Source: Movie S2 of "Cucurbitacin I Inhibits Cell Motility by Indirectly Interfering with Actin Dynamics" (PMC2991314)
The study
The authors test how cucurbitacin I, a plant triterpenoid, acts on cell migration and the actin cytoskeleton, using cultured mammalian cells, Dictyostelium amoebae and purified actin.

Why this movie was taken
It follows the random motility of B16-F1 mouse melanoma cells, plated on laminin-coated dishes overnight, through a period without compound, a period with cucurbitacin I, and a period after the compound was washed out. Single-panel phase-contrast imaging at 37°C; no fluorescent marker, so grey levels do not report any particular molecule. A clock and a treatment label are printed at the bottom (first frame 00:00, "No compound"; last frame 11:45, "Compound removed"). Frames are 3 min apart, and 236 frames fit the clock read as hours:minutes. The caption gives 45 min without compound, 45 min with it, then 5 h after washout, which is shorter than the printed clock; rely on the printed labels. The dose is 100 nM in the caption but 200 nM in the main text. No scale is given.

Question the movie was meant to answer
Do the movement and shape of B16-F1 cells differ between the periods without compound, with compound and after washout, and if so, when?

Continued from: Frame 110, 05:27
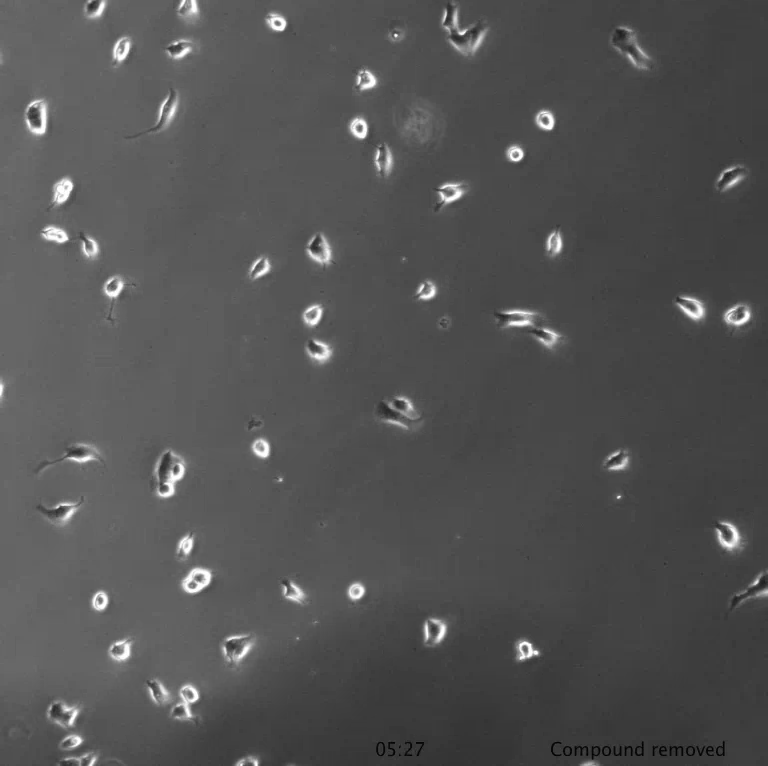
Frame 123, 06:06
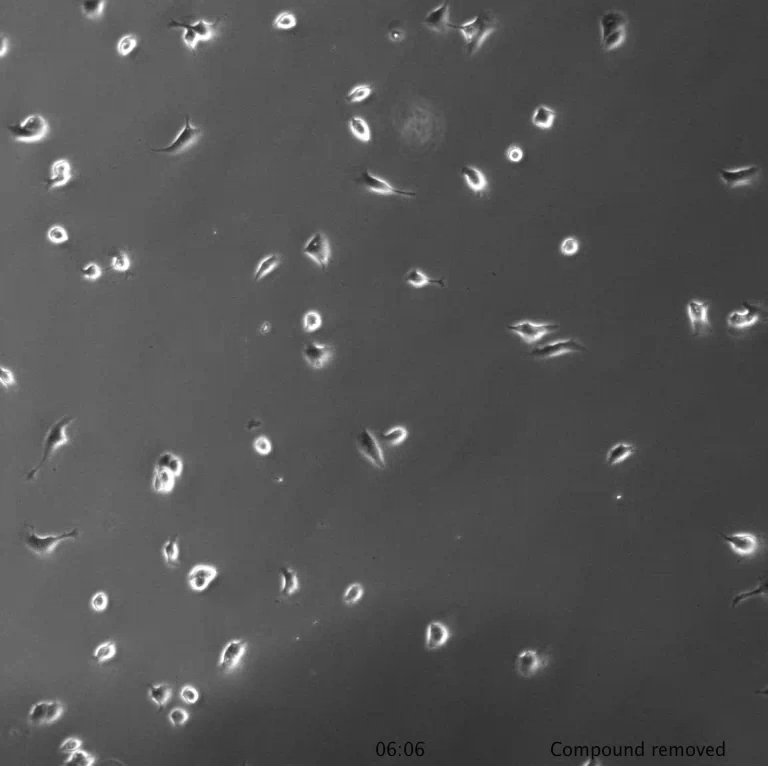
More than four hours after washout, the melanoma cells keep cycling between stretched and compact shapes, so recovered motility is being sustained. One cell in the close-up draws out a tail until about 05:54, then becomes compact by 06:00; slow stretching followed by abrupt recoil suggests that myosin II tension builds until the rear adhesion fails. Nearby, a spindle turns and lengthens into a tailed cell while another rounds up by 05:48. The overlapping crawlers slide apart into a spindle and a curved, compact cell, so their contact was temporary. The cell held between two fibres releases them and moves up to its neighbour.

The blebbing cell flattens into a broader body between 05:54 and 06:06, which weakens the earlier suggestion that it was dying. Some round cells still do not spread, but they hold their places while a small particle drifts past, so they are probably anchored rather than floating. Since rounding continues here alongside spreading, it need not reflect lingering drug.

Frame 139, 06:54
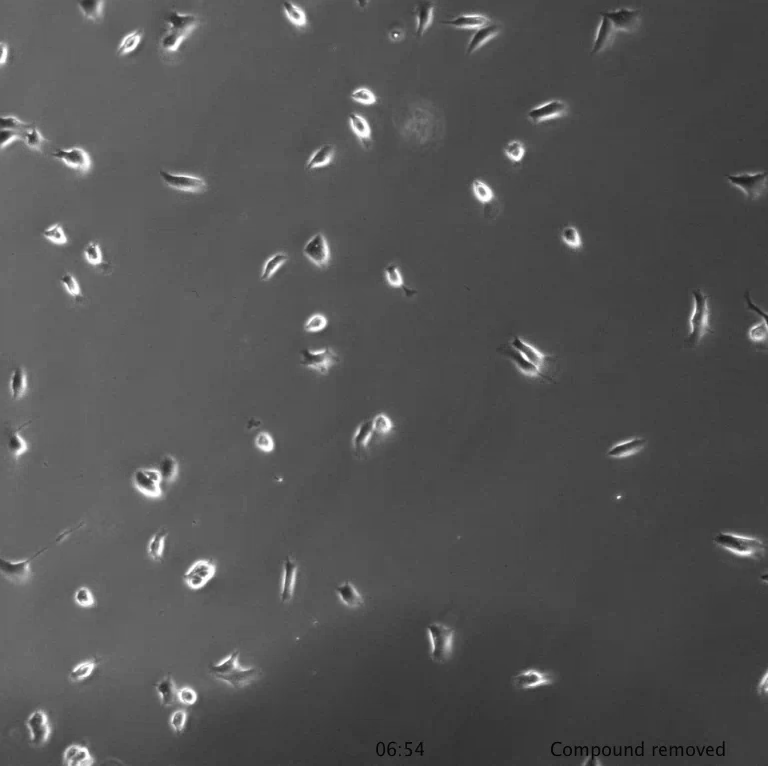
About five hours after washout, spreading extends to melanoma cells that had stayed round longest, including one already round before treatment. That ring-shaped cell opens from about 06:06 and is angular by 06:33. A lone round cell becomes teardrop-shaped only from about 06:45, and an angular, compact cell draws into a spindle by 06:39. These late starts could reflect cell-by-cell restoration of actin turnover, but a cell round before the drug need not owe its shape to it, so ordinary cycling or slow attachment would also fit.

Recovered cells can reverse quickly: one tailed spindle rounds up by 06:15, then regrows a process by 06:30 and crawls off as a spindle. A neighbour stretches into a long arc until about 06:39, then shortens with one tapered end, probably as myosin II tension releases an adhesion. Elsewhere, a two-armed cell advances but keeps a lengthening tail, so its front is working while its rear remains gripped.

The two-lobed body near the edge opens into two joined spindles, suggesting two cells. Touching crawlers also slide around each other. A few round cells still hold their places, as some did before treatment.

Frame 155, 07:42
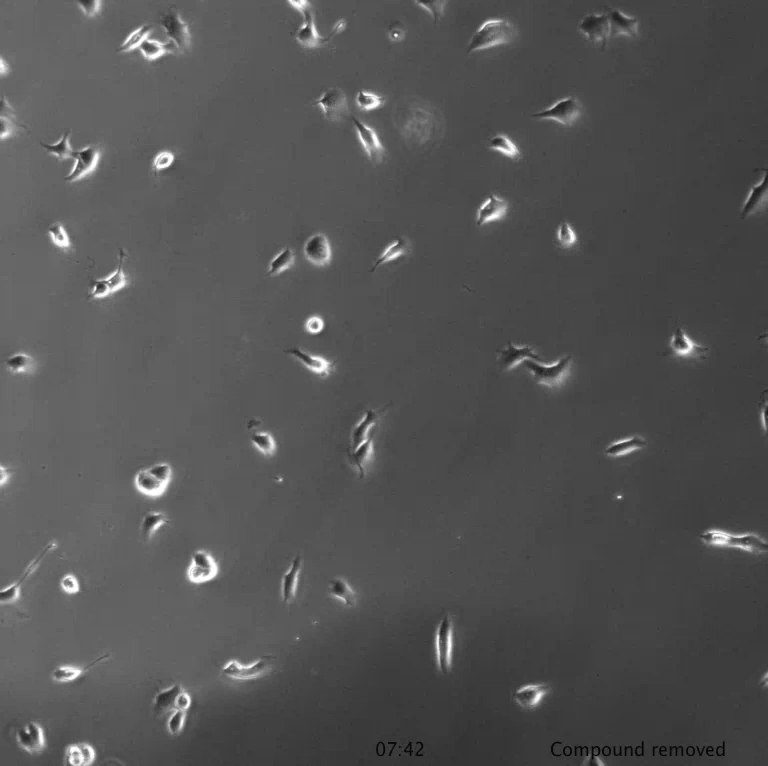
Nearly six hours after washout, melanoma cells complete whole shape cycles within tens of minutes, so recovered motility now includes rapid reversal as well as slow re-spreading. One oval cell rounds into a bright ball by 07:03, starts flattening by 07:18 and is angular by 07:42. A long spindle near the edge collapses into a compact body between 07:03 and 07:09, then spreads angular corners. Sudden collapse followed by slower spreading fits myosin II recoil after adhesion loss, then rebuilding of an actin-driven edge.

Other cells polarise. In the close-up, a many-pointed cell consolidates into a tailed crawler, while a small spindle travels about two body lengths and fans out broadly, probably as a lamellipodium takes over its front. Its neighbour instead shortens into a flat oval and rounds only after 07:33.

Two small cells meet by 07:27 and stay together, whereas the parallel pair slides end to end. One teardrop-shaped cell becomes a round ring and stays put, so a few cells remain non-motile.

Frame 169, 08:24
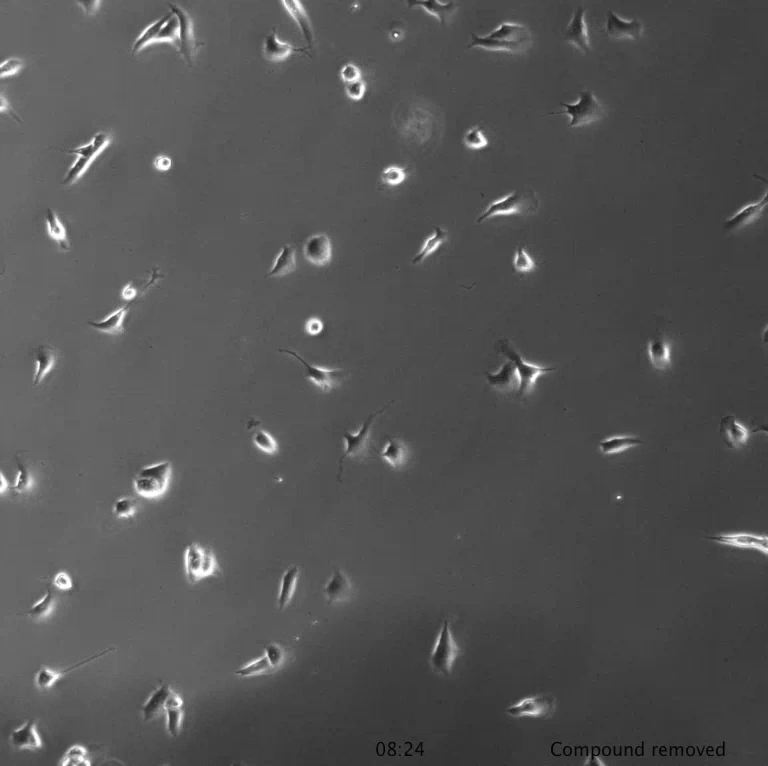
About six and a half hours after washout, the melanoma cells are still cycling, but rounding and spreading remain unsynchronised, as before treatment. In the close-up, a spindle pushes out a faint sheet, then rounds by 08:03 and is a ring by 08:09. A smaller cell compacts at 07:48 but flattens by 07:57 and is a travelling spindle by 08:18. Two neighbours touch around 08:09 and become paired round cells by 08:18, probably from contraction and loss of spreading. This recent rounding shows that a round cell need not be one left arrested by drug.

Polarity is also revised. A tailed cell becomes many-pointed late on, probably as its single front gives way to competing protrusions, while an oval cell fans a thin, lamellipodium-like sheet ahead of a retained tail. The end-to-end pair separates from about 08:03; one cell keeps long fibres at both ends, so its adhesions are slow to release. Nearer the edge, another cell's long tail is withdrawn by 08:09. A few isolated round cells still hold their places.

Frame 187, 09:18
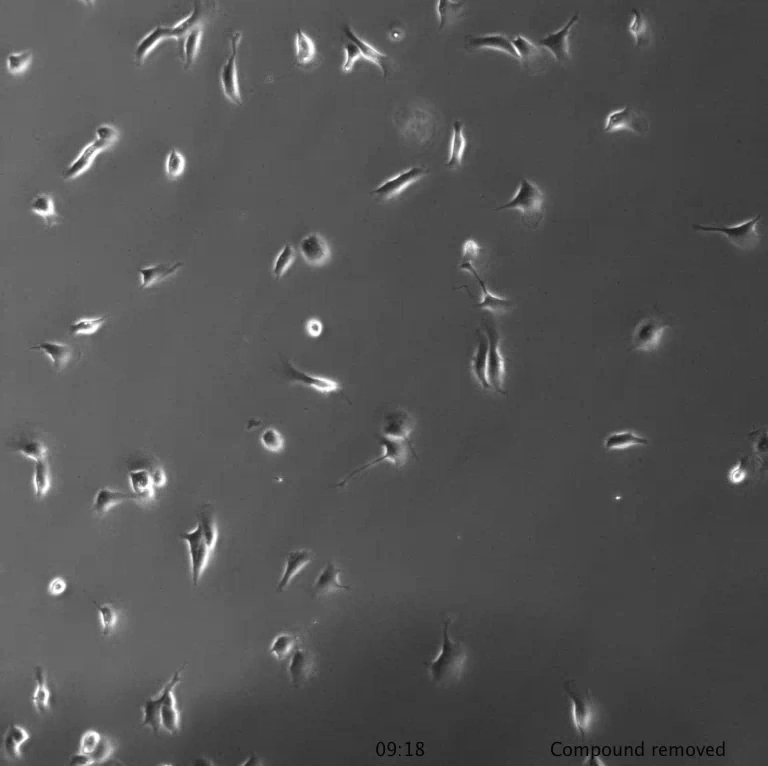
The melanoma cells keep recruiting round members into spindles more than seven hours after washout, so actin-driven spreading remains available. A bright ring-shaped cell elongates by 08:42, and a compact teardrop becomes a narrow spindle by 09:00. The two cells that rounded as a touching pair flatten again from 08:33 into angular, overlapping cells, confirming that late rounding is reversible.

Front and rear still work on different timescales. In the close-up, a tailed cell stretches until 08:51, is a bright compact body by 09:00, briefly flattens, then rounds again. The fast collapse probably reflects myosin II recoil after adhesion failure; the short re-spreading suggests a new front that did not hold. A teardrop cell fans into a crescent by 08:33, then draws out lengthwise, while an approaching spindle meets it around 09:09 and compacts. Below them, two crossed cells withdraw side arms and align in parallel.

One long-isolated round cell becomes slightly oval at the end; another stays a ring, anchored but non-motile.

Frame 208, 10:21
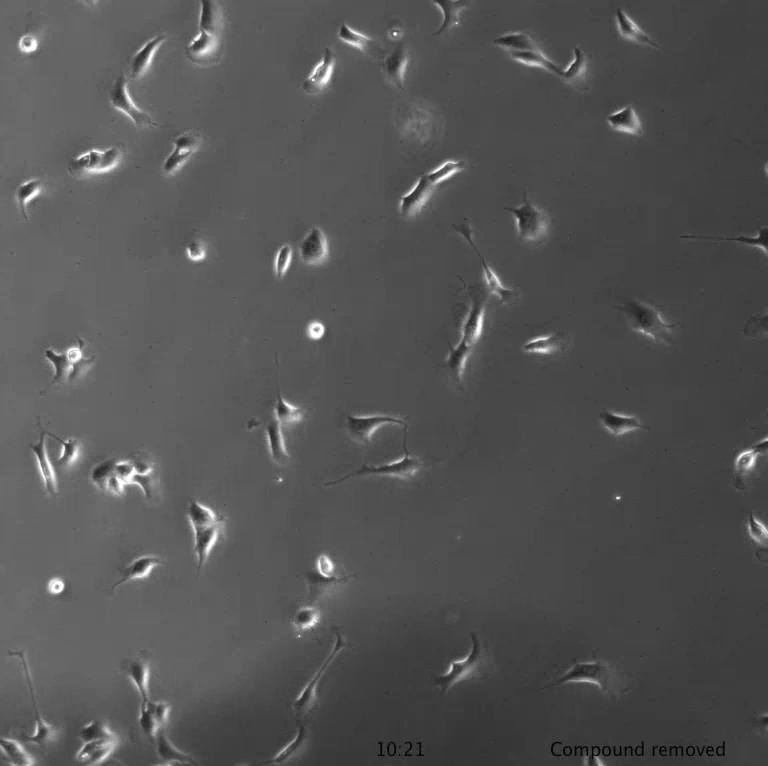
Spreading now reaches one of the last isolated round cells, about eight hours after washout. The melanoma cell beside a small clump of debris, oval before, tapers by 09:48 and becomes a spindle by 10:00. A tailed crawler reaches it only around 10:12, so contact did not trigger the change; late rebuilding of dynamic actin or ordinary cycling could explain it. Another large round cell turns pointed, while two bright rings stay put.

The approaching crawler advances while its tail lengthens and thins, so its front probably outpaces adhesion release at the rear. A compact cell lower in the close-up flattens by 09:39, turns, and travels off as a tailed crawler, whereas a cell near the edge broadens into a crescent.

Rounding also continues: one of two neighbouring fans compacts from 09:48 into a bright body against its flat partner, and another pair ends with a small round cell over a branched one. Protrusion and contraction therefore still alternate cell by cell, as before treatment.

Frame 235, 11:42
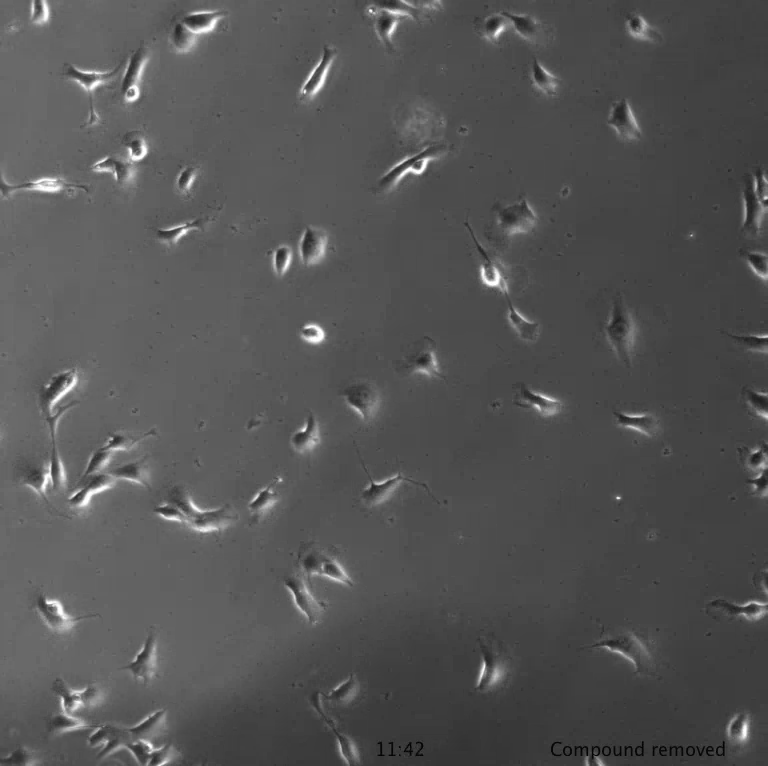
Ten hours after washout, nearly all the melanoma cells are spread or crawling, so the contraction seen with cucurbitacin I was reversible in most of the population. Outlines are about a quarter longer than before treatment, partly because cells touch, and movement is at least as frequent, so the population does not simply return to its short baseline; longer time on laminin may contribute. An isolated cell that had shortened from a spindle to a compact body by 10:21 becomes oval by 10:36 and a branched spindle by 11:42, without contact, which looks like ordinary cycling. The bright body against its flat partner keeps its halo until about 11:03, then flattens beside it by 11:15, while the small round cell over its branched partner stretches alongside it by about 10:42.

Neighbours rearrange too: a tight cluster opens into separate, elongated cells after 11:00, and the parallel pair separates by 10:48. Contraction continues meanwhile: one cell becomes a bright body on a long fibre between 11:30 and 11:42, probably by myosin II.

Of the last bright rings, one becomes oval but stays put. A crawler reaches the other by 11:00, they overlap from about 11:09, and the ring's round outline is gone by 11:21; engulfment cannot be distinguished from one lying on the other.

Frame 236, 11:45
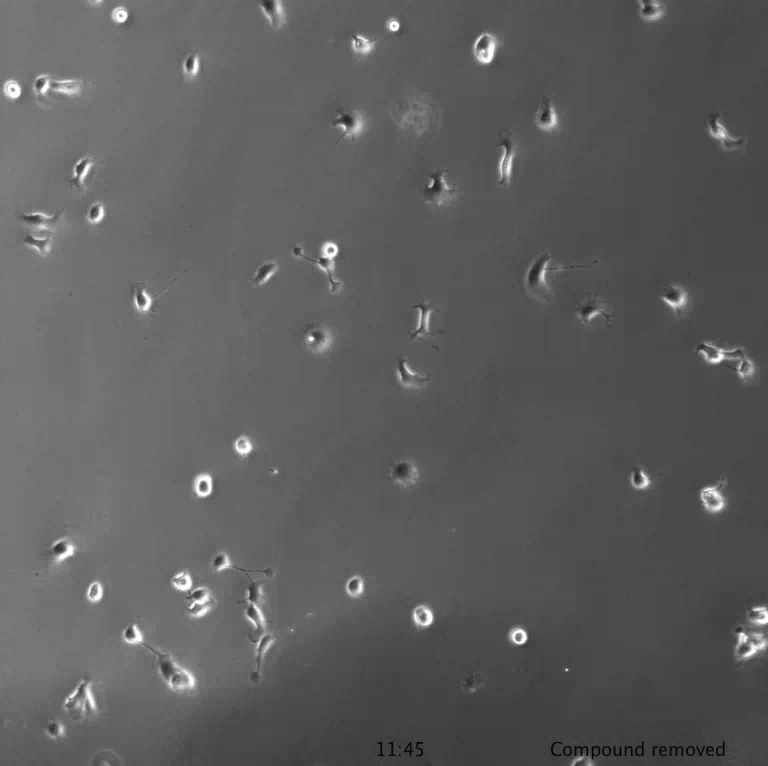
The melanoma cells cannot have done what this last frame seems to show. A population that was almost entirely spread or crawling is replaced within three minutes by one in different places, with many round cells and others holding crescents and long fibres on the laminin. Crawling in this movie took tens of minutes to cover a body length or two, and rounding was never synchronous.

It is an early frame out of order. Nearly every cell, with its arms and fibres, has a counterpart at 00:51 and at 00:54, and the shapes lie between the two. The field lines up with 00:51, without the shift seen at the first treated frame, and the debris clump that arrived with the compound is absent, so this is most likely the last untreated image carrying a late label.

Placed there, it shows that some losses first noted at 00:54 had already happened: the polarised cell's tail and the rounded cell's stubby process are gone, and the compact cell has withdrawn one of its two fibres. These belong to untreated cycling rather than to drug or fluid shear.

The frame should not count as relapse. The recovery conclusion rests on the sequence to 11:42: rapid arrest and slow contraction with cucurbitacin I, continued rounding after washout, then staggered return of protrusion and motility in most cells.

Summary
B16-F1 cells crawl by coupling actin-driven protrusion and actin disassembly to laminin adhesion and myosin II contraction; this description comes from other work, because the movie shows only shape and movement. Without compound (00:00–00:51), cells spread, rounded, polarised and travelled out of step, and about 20% shifted noticeably in any three minutes. With cucurbitacin I (00:54–01:36) this fell to about 2%, almost from the first treated frames, while spread cells drew more slowly into thick, bright centres with short arms still attached. After washout (from 01:39) movement stayed near 1% until about 02:24, many arms were lost by about 02:27, and some cells rounded as late as 02:57. Probably actin turnover failed while contractile force persisted. A minority became active after 02:30, many re-spread after 03:30, and crawling with tail release was widespread by 04:51. Movement reached the untreated level by about 07:00 and then exceeded it to 11:42.

The 11:45 frame is an untreated image out of order: its cells lie between those at 00:51 and 00:54, and its field is not yet shifted. It is not a relapse.

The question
Yes, movement and shape differ: cycling before, arrest within minutes of the compound, contraction continuing past washout, then staggered recovery, clear by 04:06–04:51. The frames at 11:45 (really untreated), 01:36, 02:27, 04:51 and 07:42 show the sequence. In a companion movie at 200 nM without washout, B16-F1 cells were still contracted and nearly still when it ended at 04:09, about four hours after addition, so time alone probably does not explain the recovery, although the dose differs. Limits remain: rounding existed beforehand, some cells already round before treatment spread for the first time hours after washout, the late population is more spread than the baseline, and there is no vehicle or mock-wash control. Phase contrast cannot show actin, and the dose is uncertain.

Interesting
1. Arrest was fast but rounding went on for about an hour or more after washout. Retained compound or lasting damage could explain this; cucurbitacins can bind protein thiols covalently, including on cofilin-1 [PMC3751690], and actin clumps caused by cucurbitacin IIa did not reverse within two hours of rinsing [PMC3048206]. I am confident of the delay, not its cause. Varying exposure and wash time, imaging LifeAct, and adding blebbistatin would help.

2. One cell kept a broad, thin sheet, somewhat wider from about 01:12, while most others contracted. It held that outline to 02:27, became an arch, then gave two cells between 04:21 and 04:36 that crawled apart by 05:21, so it probably divided. Cells may differ in uptake, cycle stage or contractility. It is only one cell; cell-cycle reporters and a dose series could test this.

3. Three compact cells turned two-lobed within a frame or two (03:42, 03:57, 04:27), then returned to one outline in roughly 15–25 minutes. Cytokinesis may have failed, which would fit disturbed actin, but blebbing is possible, and a peanut-shaped body also shortened to a ring before treatment. One large compound body seen at 07:42 came from two separate cells that met about 04:06, so it is not evidence for failed division. My confidence is low to moderate. Nuclear and membrane labels, with counts of binucleate cells against vehicle controls, would decide.

